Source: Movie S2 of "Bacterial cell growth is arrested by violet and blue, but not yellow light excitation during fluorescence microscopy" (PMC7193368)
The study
The authors film live bacteria while exposing them to the excitation light commonly used in fluorescence microscopy, at different wavelengths and doses, and follow the cells by bright field imaging.

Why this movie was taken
It shows the 445 nm (CFP excitation) condition; other movies show bright field only or 514 nm (YFP) excitation. The cells are exponentially growing Bacillus subtilis, strain PG26, carrying a lacO array near the chromosome origin and expressing LacI-CFP, which binds the array and marks origins. They lie on an agarose pad containing growth medium. Every 10 s they received a 100 ms 445 nm laser exposure (12 mW at the image plane), followed two seconds later by a bright field image. Only the bright field images are shown, so no CFP signal is visible. Single panel, 121 frames, played at 20 frames per second; no clock or scale bar is visible in the frames supplied. Movie S3 has the same caption; this file was assigned by its number.

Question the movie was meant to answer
How do the cells' length, shape and appearance behave over time under repeated 445 nm exposure?

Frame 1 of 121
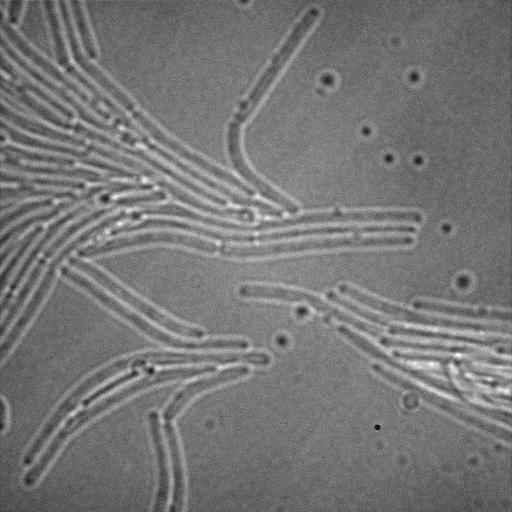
These *Bacillus subtilis* cells are rods growing as chains and small microcolonies on nutrient agarose. In this species, Rod complexes guided by MreB insert new peptidoglycan along the side wall. Turgor keeps the wall stretched, so a healthy rod lengthens at nearly constant width. FtsZ then directs septum formation, and daughters often stay joined end to end. The parallel bundles here fit that growth history, with neighbours lying flank to flank and sharp bends where successive cells probably meet at their poles.

The experiment asks whether this growth survives repeated 445 nm light. Blue light can excite flavins and porphyrins, and possibly the LacI-CFP itself, generating reactive oxygen species that could damage membranes, proteins or DNA. At one exposure every 10 s, the series lasts about 20 minutes, long enough for fast-growing cells to elongate substantially.

For now the cells look intact. Most rods have smooth outlines, even width and fairly uniform, dense cytoplasm, with no widespread shrinkage or lysis. One still image cannot show growth rate, but several chains end in open space, where advancing tips would reveal elongation. The crowded bundle, where cells appear to overlap, is harder to read and may also push its members around as they grow.

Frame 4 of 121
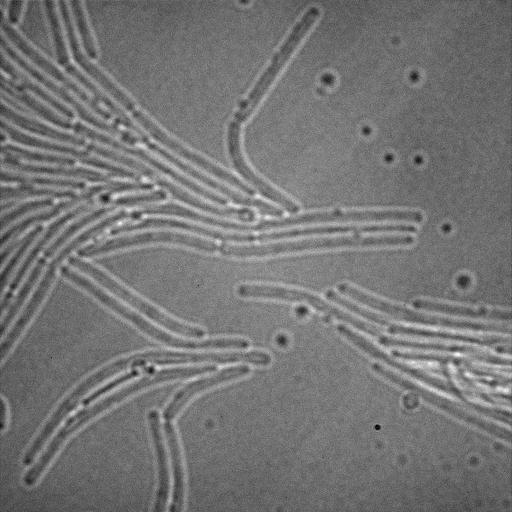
The cells show little elongation over these 30 seconds, about three light exposures. The three-stranded chain keeps its length from junction to free tip, while the poles at the edge of the other microcolony edge outward by only about a twentieth of a cell width. The rods keep their width, smooth outlines and dense cytoplasm, so there is no sign of lysis, plasmolysis or gross turgor loss.

These cells should not be judged against a 20 to 30 minute doubling time. The study's 514 nm movie appears to show this same field earlier, although its caption names another strain. There the strands lengthen by about 0.55% per minute, a doubling time near two hours. At that rate a strand would gain only about 0.3% here, too little to see, so unchanged strands say nothing yet about arrest. The microcolony's edge is more telling, because small increments add up along many cells. Its foremost pole advanced by about 0.3 cell widths per minute in the earlier movie and moves at less than half that speed now. Growth may therefore already be slowing, but any photochemical damage has not yet changed cell shape.

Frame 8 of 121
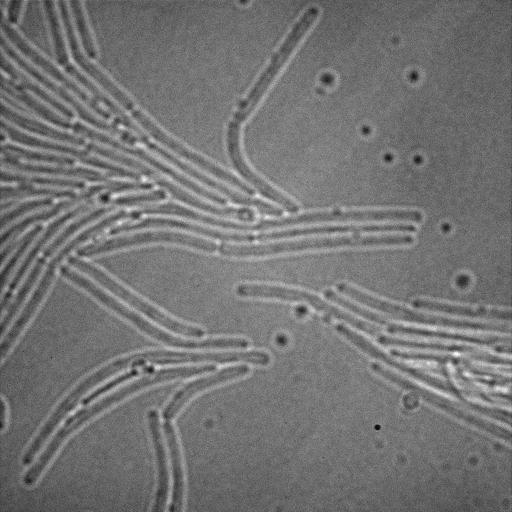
Elongation persists weakly in the other microcolony after roughly seven light exposures. All its edge poles have crept outward, by about 0.1 to 0.2 cell widths since the start, while nearby particles stay put. The advance is small but shared by every pole I can follow there, which fits residual growth farther back in the bundle pushing them. The foremost pole moves at well under half its speed in the study's earlier 514 nm movie of this field.

Along the three-stranded chain, the distance from cell junction to free pole does not change measurably over these 40 seconds. At the earlier rate of about 0.55% per minute it would have gained only about 0.4%, so this strand alone cannot yet show that growth has stopped.

The rods keep their width, outlines and dense cytoplasm, so wall and membrane are holding turgor. Growth is probably slowing without lysis, perhaps because photo-oxidation impairs respiration or precursor supply. A slow medium or low temperature explains the slow earlier growth but not a further slowdown in the same cells, unless the conditions also changed.

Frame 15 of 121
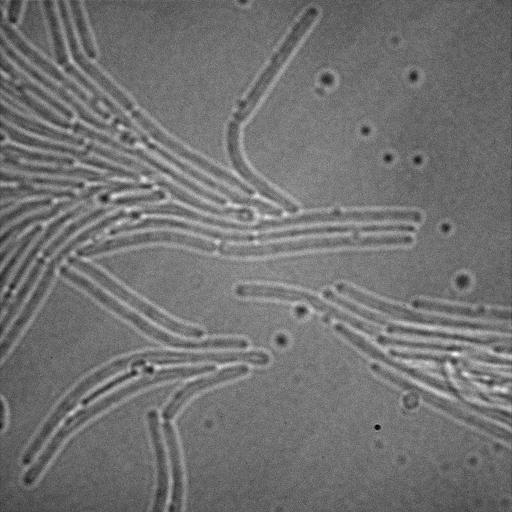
Elongation is fading further. In the other microcolony the edge poles creep outward by only another twentieth or so of a cell width over these 70 seconds, relative to stationary particles. The foremost pole moves at about a fifth of its speed in the study's earlier 514 nm movie of this field. A steady loss of speed fits residual growth running down in many cells at once, although relaxation of the crowded bundle could contribute.

The three-stranded chain has stopped lengthening within the precision available. In the 2.3 minutes since the start, its earlier rate of 0.55% per minute would have added about 1.3%, or a fifth of a cell width from junction to free tip, yet the span is unchanged. The chain does not buckle either, so hidden growth against a stuck tip is unlikely.

The rods keep their width, outlines and dense cytoplasm, with no new lysis or plasmolysis. Turgor therefore seems to be maintained while wall expansion lags. Light-generated oxidants impairing metabolism or envelope synthesis would fit, but these frames cannot identify the target.

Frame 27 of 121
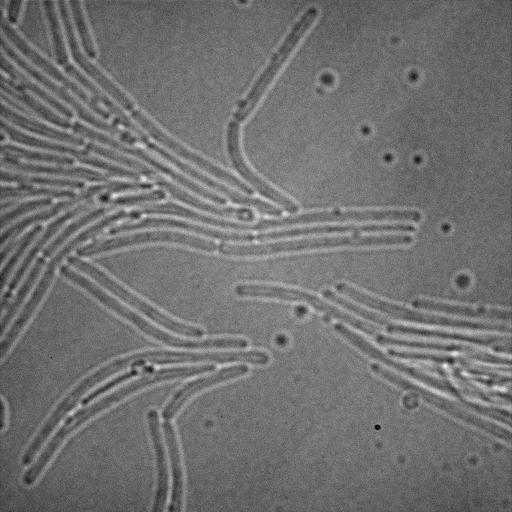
The cells have now nearly or completely stopped elongating. The poles at the edge of the other microcolony finish their creep with a last few hundredths of a cell width, leaving them about 0.1 to 0.3 cell widths beyond their starting positions. Along the three-stranded chain, two minutes at the earlier rate of 0.55% per minute would have added about a sixth of a cell width between junction and free tip. Instead the span stays the same or shortens by a barely measurable 0.3%.

In that colony's tangle of overlapping cells, a dark spot, probably a cell end, grows stronger beside a bright one that persists. A small slide or tilt of stacked cells would explain it, without requiring growth.

After about 26 exposures, the rods still keep their width, outlines and dense cytoplasm. This looks like growth arrest without lysis, reached over roughly the first three to four minutes. A stall in wall synthesis, or in the metabolism feeding it, would explain it. Intact outlines do not show that the cells remain viable.

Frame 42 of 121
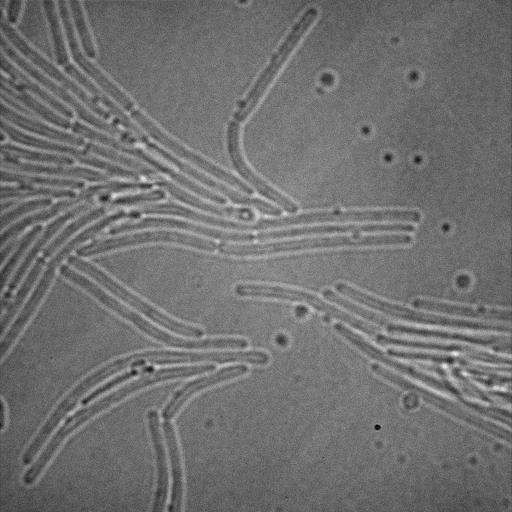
The cells remain arrested. Over these 150 seconds, growth at the earlier rate of 0.55% per minute would have added about 1.4% to the three-stranded chain, or a fifth of a cell width between junction and free tip. Its outer strand keeps its length to within about a tenth of a percent, and any change in the middle strand is barely measurable. The poles of the other microcolony also stay put, so their earlier creep has not resumed.

The sparsely surrounded chains are as static as the packed bundles, which argues against crowding or local nutrient depletion as the cause. A condition shared by all the cells, such as the light dose or the pad itself, fits better. No new cell junctions are evident either, though bright field could miss early septa.

After about 41 exposures, the rods keep their width and outlines without lysis. Their interiors look paler only at the end, abruptly and across the field, so a slight focus shift is likelier than loss of cytoplasm.

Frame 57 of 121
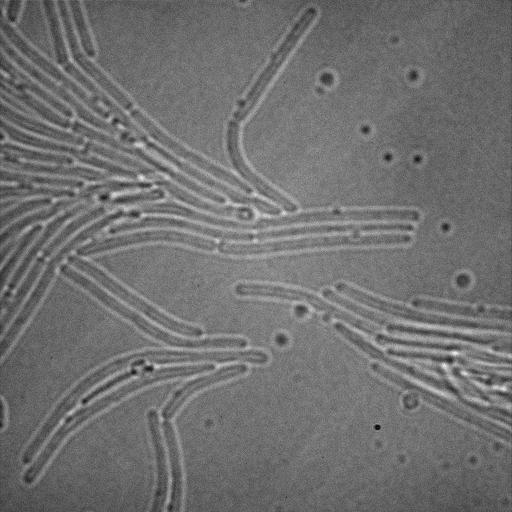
The cells stay arrested through another 150 seconds, with junctions and bends unchanged in both the open chains and the crowded colony. By now, about nine minutes in, the earlier rate of 0.55% per minute should have lengthened the strands by about 5%. The three-stranded chain is instead roughly 0.7% shorter than at the start, and its free tips have slipped back by about 0.15 cell widths. Slow growth therefore no longer explains the lack of elongation. The slight shortening is close to the limit of detection, and the recent focus shift could contribute. Nothing suggests recovery between pulses, though at one every 10 s the cells have little time for it.

The rods do not bulge or lyse. If wall synthesis alone had failed while autolysins kept cutting, weakened walls might eventually swell or burst. Their stability hints that synthesis and hydrolysis stopped together, perhaps through a broader metabolic block, although lysis could simply come later. The interiors have not grown markedly paler since the previous note, which argues against gross loss of cytoplasm.

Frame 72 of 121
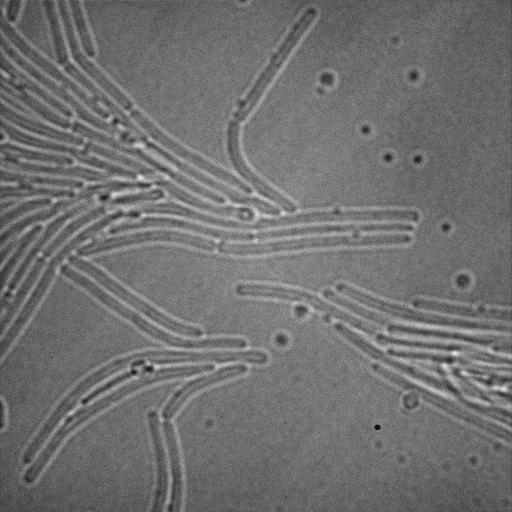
The cells remain arrested, with no resumption of growth after about 71 exposures. At nearly 12 minutes, the earlier rate of 0.55% per minute should have made the strands about 6 to 7% longer. Junctions and bends hold their places and no new division sites are evident, but the free poles do not stay quite still. Over this interval nearly all of them, in open chains and in the other microcolony, draw in by a few hundredths of a cell width. The three-stranded chain is now about 0.7 to 0.9% shorter than at the start.

This slight shortening matters for turgor. The *B. subtilis* wall is elastic, so a gradual fall in internal pressure would shorten the rods in just this way. The loss is small, so the cells probably still hold most of their turgor and have not become grossly leaky. A stall in metabolism or envelope synthesis therefore fits better than membrane rupture, though slow leakage or drying of the pad could already be drawing water out.

My earlier suggestion that wall synthesis and hydrolysis stopped together remains tentative, because autolysis can take longer than this to become visible.

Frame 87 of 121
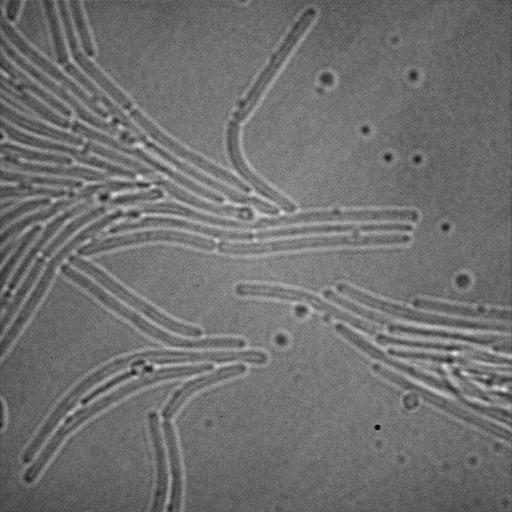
The arrested cells are shortening slowly. After about 86 exposures, every free pole I can follow has moved slightly inward over this interval, by up to a tenth of a cell width, whichever way it faces. The three-stranded chain is now about 1.2 to 1.4% shorter from junction to tip than at the start, and its tips lie about 0.3 cell widths back. Poles pointing in opposite directions retreat together while nearby particles stay put, so field drift cannot explain it. A slow fall in turgor, with the elastic wall relaxing, fits best. Drying of the pad would look similar at this stage.

By now, just over 14 minutes in, growth at the earlier rate of 0.55% per minute would have made the strands about 8% longer. I see no clear new junctions or constrictions, but cells doubling in about two hours would have produced few divisions in this time, so their absence says little about FtsZ.

The rods still show no swelling or lysis. The arrest therefore remains non-lytic, which probably points to a metabolic or biosynthetic block, but does not distinguish dormant, injured or dead cells.

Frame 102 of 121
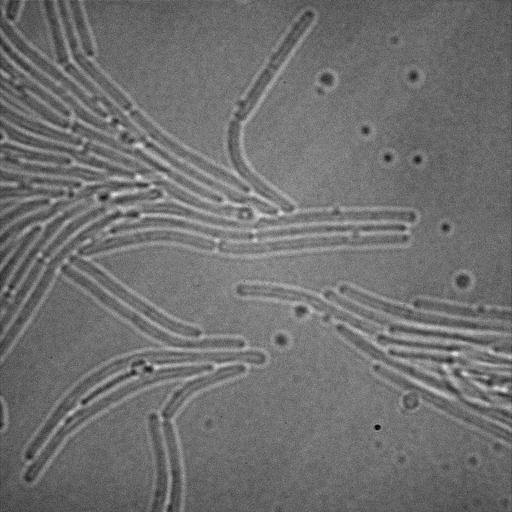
Individual arrested cells now begin to shrink abruptly, on top of the slow shortening already under way. The front end of the middle strand in the three-stranded chain snaps back by nearly half a cell width within about 20 seconds, just past 16 minutes, and then stops. Its flanking strands do not follow: they step or creep back by only about a tenth of a cell width. Within the next 20 to 30 seconds the upper tip of the curved chains starts to withdraw quickly, one pole of the other microcolony begins to move, and the free end of the upper open chain speeds up. Junctions and nearby particles stay put, so neither drift nor a focus change explains this.

A sudden fall in turgor in single cells would let the elastic wall recoil this way. Light-damaged membranes may lose small solutes once a threshold is crossed, with water following. Drying of the pad should act on touching neighbours together, so it fits the snap poorly, though it could contribute to the slow component. The retracting ends darken, which suggests that the cell contents become concentrated rather than spill out. Outlines stay continuous, with no obvious lysis or ghost cells. After about 101 exposures, the cells show no recovery of growth.

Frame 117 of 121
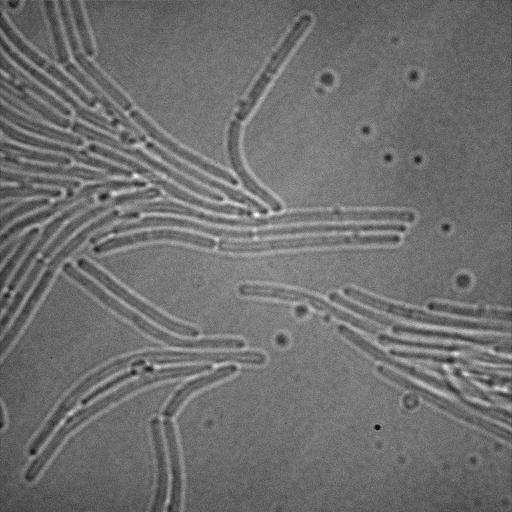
The arrested cells are now shrinking one after another, which fits individual cells losing turgor. In the three-stranded chain, the rear cell of the outer strand draws its far pole in by about one cell width, roughly 10% of its length, within about 50 seconds, while its junction stays put. The front of the same strand snaps back separately by more than half a cell width at nearly the same time. The lower curved cell of the upper open chain had already shortened by a similar amount, over about a minute. An edge cell of the other microcolony and the short bent cell below the curved chains each retract by about a cell width as well, while some neighbouring tips barely move.

This is too large and uneven for a focus change, and the asynchrony makes pad drying less likely as the main cause. Light-damaged membranes or failed ion pumping probably let small solutes escape, water follows, and the elastic wall recoils. Each cell's interior darkens as it shortens, suggesting that macromolecules remain and become concentrated. In the upper rod of the open chain only the lower half darkens, and a pale cross-line appears between the halves. That line is probably an existing septum revealed by the contraction, showing that joined cells fail separately. There are no clear ghosts, so this is contraction without evident lysis after about 116 exposures.

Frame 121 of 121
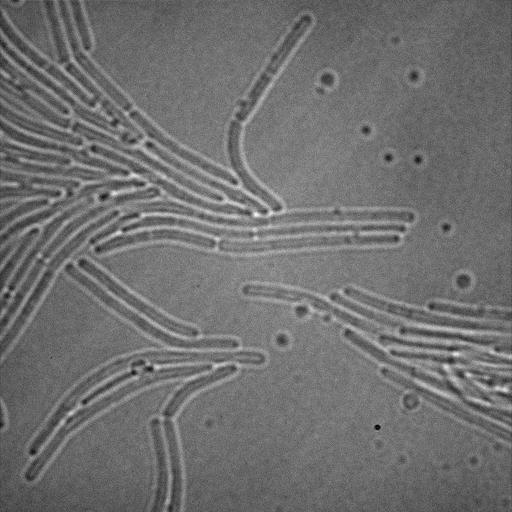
The contraction is spreading to more of the arrested cells, while some that shrank earlier have stopped. In the isolated pair, the longer strand pulls in at both ends, by up to about half a cell width over 40 seconds. Its flank-to-flank partner had already shortened by the start of this interval and now changes little. Several poles at the edge of the other microcolony also retract, most by a quarter to a half of a cell width, as does the rear end of the middle strand in the three-stranded chain. Neighbours sharing the same pad differ, which again favours turgor loss that each cell reaches at its own time.

The outer strand's rear cell, which shortened abruptly before, now holds steady. Its elastic wall has probably relaxed close to its unstretched length. Damaged membranes or failed ion pumping could drive this, but bright field cannot tell which.

After about 120 exposures, growth has not resumed and no cell clearly lyses. The sequence is early arrest, slow shortening, then abrupt shrinkage cell by cell. The study's bright-field-only cells, and this field in its 514 nm movie, keep elongating over 12 minutes, which supports the 445 nm exposure as the cause without identifying its target.

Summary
Growing *B. subtilis* cells insert new wall while turgor stretches it, so rods lengthen at near-constant width. The study's 514 nm movie appears to show these same cells earlier, lengthening by about 0.55% per minute (doubling in about two hours). Here that growth fades within minutes. Poles of one microcolony creep outward by about 0.1 to 0.3 cell widths at falling speed and stop by about 4 minutes, while the strands of the three-stranded chain never measurably lengthen. At the earlier rate they would have gained about 8% by 14 minutes. Instead they shorten slowly, by 1.2 to 1.4%.

From just past 16 minutes, single cells shrink abruptly, at different times, in about 20 to 60 seconds each. The most affected lose roughly 10% or slightly more of their length, and their interiors darken. None clearly lyses. Early failure of metabolism or envelope synthesis, then turgor loss as membranes or ion pumps fail, would fit. Photo-oxidation through flavins or porphyrins is a widely accepted route for blue-light damage (PMC9353137), but this movie does not show the target.

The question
Under repeated 445 nm exposure, cells stop elongating within about 4 minutes, shorten very slightly for the next 10 to 12, then shrink abruptly one by one. Rod shape persists. Frames 1 to 27 show the fading growth, 27 to 87 the arrest with slow shortening, and 98 to 121 the abrupt shrinkage.

The companion movies strengthen the case for light. Bright-field-only cells lengthen by about 3 to 6% in 12 minutes, and this field kept growing in the 514 nm movie, although that movie's caption names another strain. A second 445 nm movie shows rods static for 12 minutes and then shrinking. A *ytvA* mutant under 445 nm also stops and later shrinks by 6 to 15%, so the photoreceptor YtvA is not needed. The two 445 nm companions examined also carry LacI-CFP, so whether the fluorophore contributes stays open. This movie does not test viability or reversibility.

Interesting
1. Joined cells shrink separately. The front of the middle strand snaps back while its neighbours barely move, and in the upper open chain one half of a rod darkens while the other does not, with a septum appearing between them. Each compartment may cross its own damage threshold. I am confident of the asynchrony, less so of the cause. Propidium iodide and a membrane-potential dye, imaged sparingly after graded doses, could test it.

2. Arrest precedes abrupt shrinkage by about 12 minutes, with slow shortening between. Growth may fail at a lower dose than osmotic control, or shrinkage may be a delayed result of arrest. The order is clear, the mechanism is not. Stopping the light at 2, 5 or 10 minutes and following regrowth or shrinkage would separate these.

3. The most affected cells shorten by about 10%, and their interiors darken as they do so. In *E. coli*, growing walls were about 10% longer than after a large hyperosmotic shock (PMC8418109), so loss of most turgor is plausible here, though the two walls differ. Width changes little, within the precision available. Wall and membrane labels added after exposure, compared with hyperosmotic shock, would distinguish wall recoil from plasmolysis.

